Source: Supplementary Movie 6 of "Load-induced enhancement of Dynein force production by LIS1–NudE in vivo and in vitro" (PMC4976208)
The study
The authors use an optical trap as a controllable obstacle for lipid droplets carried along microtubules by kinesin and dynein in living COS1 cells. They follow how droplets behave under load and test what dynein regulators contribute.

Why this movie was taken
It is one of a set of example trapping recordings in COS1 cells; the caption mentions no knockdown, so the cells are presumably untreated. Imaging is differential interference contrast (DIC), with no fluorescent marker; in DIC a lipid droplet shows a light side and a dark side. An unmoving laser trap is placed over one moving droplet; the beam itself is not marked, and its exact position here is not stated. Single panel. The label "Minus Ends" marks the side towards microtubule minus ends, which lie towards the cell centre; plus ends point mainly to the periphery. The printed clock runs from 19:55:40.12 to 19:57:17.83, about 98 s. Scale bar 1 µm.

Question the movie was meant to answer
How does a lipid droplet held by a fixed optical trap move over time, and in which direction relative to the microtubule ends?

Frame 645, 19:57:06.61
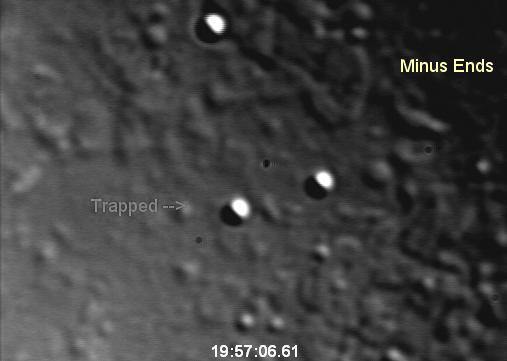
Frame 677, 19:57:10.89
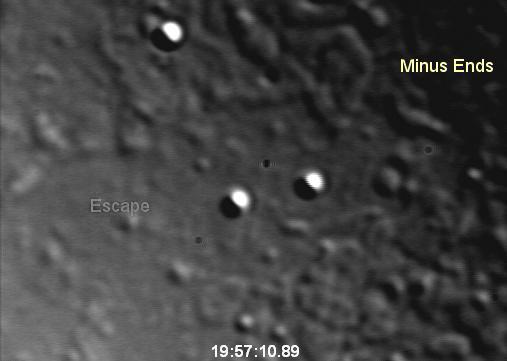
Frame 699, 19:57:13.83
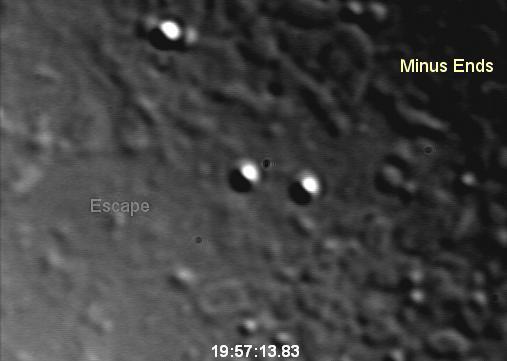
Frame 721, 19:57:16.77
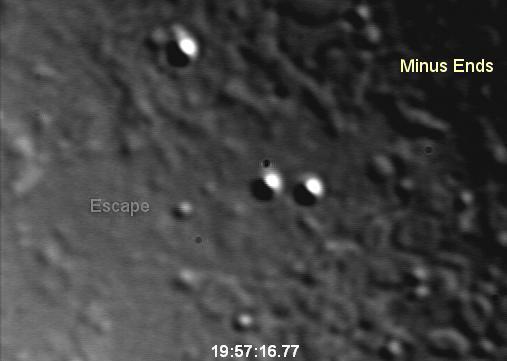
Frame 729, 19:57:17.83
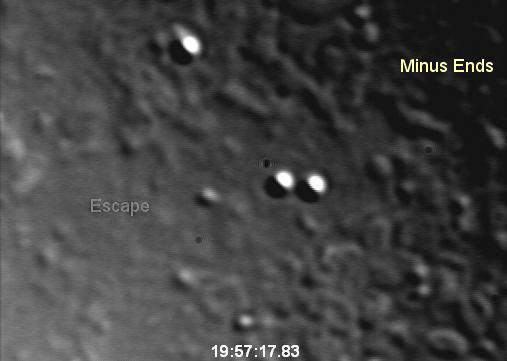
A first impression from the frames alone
Escape by sidestep: the droplet leaves at a steep angle to its incoming path, then turns sharply back to an inward heading about 1 µm to one side. Frames: before capture the droplet ran inward, slanting away from the third droplet. The escape begins almost purely sideways, toward the third droplet (about 0.35 µm, then roughly 0.75 µm oblique). After the pause near 19:57:13.8-14.6 the path turns by very roughly 80-90 degrees and runs inward, close to the incoming heading but displaced sideways. The held pull near frame 562 already leaned toward the escape side, unlike the incoming run. Inference: the droplet may have left on a crossing microtubule and then changed to an inward one, so it got round the obstacle by changing tracks as well as, or instead of, pulling harder on the original one. Motors on a large droplet can contact more than one filament (established). This differs from the force-adaptation reading in the notes.

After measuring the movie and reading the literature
Trapped fat droplet escapes sideways, then turns inward
In one of five laser-trap recordings measured, a fat droplet in a living cell broke free at a steep angle to the path it came in on, went about 1.2 µm sideways and then turned sharply inward; it may have changed microtubules, but none was visible and untrapped droplets make similar turns.

No microtubule is labelled in this movie, so the change of track proposed by the first reader cannot be tested directly. Two tests that could be run went against a general claim. In four other escape movies the exit line lies within 2-25° of the entry line, so the sideways exit is 1 of 5. And sharp turns are common without a trap: 41% of 64 rough measurements on untrapped droplets exceed 60°.

What is seen is clear. The droplet came in at -33°, was held for about 83 s within about 20 nm scatter, crept outward for nearly 5 s, then broke free at up to about 0.9 µm/s. The outgoing leg points at 75°, or 109° from the entry heading, and is 1.17 µm long. The path then bends by about 90° and ends within 20-27° of the original heading, more than 1 µm to one side. The background stays still, and the same measurement recovers an injected shift.

Straight segments joined by a sharp bend fit a droplet changing microtubules. That is inference, at about even odds. Several measurements speak for other readings. The creep direction itself rotated, as a swinging filament might do. The trapped droplet alone lost bright area as it left, so it probably also moved along the viewing axis. The third droplet, which had made no large move in the preceding 83 s, made its only large moves in the same last 10 s, and its steps became weakly correlated with those of the trapped droplet. A shared disturbance is therefore a serious rival, although the headings differ and there is no bulk flow.

The stronger claim, that the droplet got round the obstacle instead of pulling harder, is not supported. A fixed trap pulls back from every in-plane direction. The droplet crept to 0.28-0.36 µm before release, past the maximum-force distance drawn in Figure 1b, and its creep lasted about as long as the late minus-end attempts in Figure 3c. One event proves nothing about adaptation, but it does not contradict it.

The figures that I viewed for the in-cell experiment, Figures 1-3 and Supplementary Figures 1-2, show one-dimensional traces or pooled values, never an escape angle. Endolysosomes are known to pause and switch at microtubule crossings and to shift off-axis past obstacles. What remains new is a single, unlabelled example in a trapped droplet, and a caution: at release this droplet was moving almost across its entry path, so its polarity there is assumed rather than seen.

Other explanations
1. One bent or swinging microtubule throughout (about 18%). For: creep direction rotates from 62° to 112° before the burst. Against: nearby texture still. The authors report no obvious microtubule motion, but the file captioned as that movie is another trapping clip.
2. A shared disturbance moving several organelles (about 17%, raised after the recheck). For: the third droplet never moved over 13.1 px in 20 frames before frame 651, then reached 43.9 px, exceeding 20 px from frame 663; its run starts just after the creep begins and it turns within a few frames of the trapped droplet. Step correlation rises from about 0 in the hold to 0.53 (x) and 0.31 (y) in frames 651-729. Against: overall step alignment is weak (0.20), initial headings differ (-169° and 75°), the inner droplet shows no large move, and there is no bulk flow.
3. Trap moved, weakened or off, or axial escape (about 14%). For: piezo-mirror steering exists; the cap of this droplet alone shrinks. Against: trap described as unmoving, held position stable, slow creep before fast release. No laser record is available.
4. Stage or image artefact (about 1%): excluded by registration.

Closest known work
Nearest opened: PMC5482975 (passages): endolysosomes pass, pause, switch or reverse at microtubule intersections, and shift off-axis by about 80 nm past obstacles. Same: pause, change of track, obstacle. Different: no trap, no lipid droplet, far smaller off-axis steps. Bálint and colleagues 2013, cited there, not opened.
PMC3573032 (passages): simulated multi-motor cargo switching at actin crossings by tug-of-war; different filament and motor, no trap.
PMC5461480 (opening of abstract only): myosin Va liposomes at actin intersections in vitro.
PMC4976208 (source, opened): same movie, reports force adaptation only.
Left as new: one unlabelled example of a steeply angled exit from a laser trap in a cell, followed by an inward turn.

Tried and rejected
Second stage move or bulk flow during escape: none. Visible filament along the path: none usable. Sideways exit as a general feature: 0 of 4 other movies. Sharp turns special to trapping: no; of 64 pooled turns of untrapped droplets between legs of about 0.5 µm, 41% exceed 60° and 30% lie at 45-135°. That pool uses rough nearest-neighbour linking, includes wandering droplets, and weights movies unequally (3 to 21 turns each). Common motion with neighbours: weak but not absent for the third droplet, so not rejected. Caption check: file s13 does not match its caption, so microtubule geometry could not be examined.

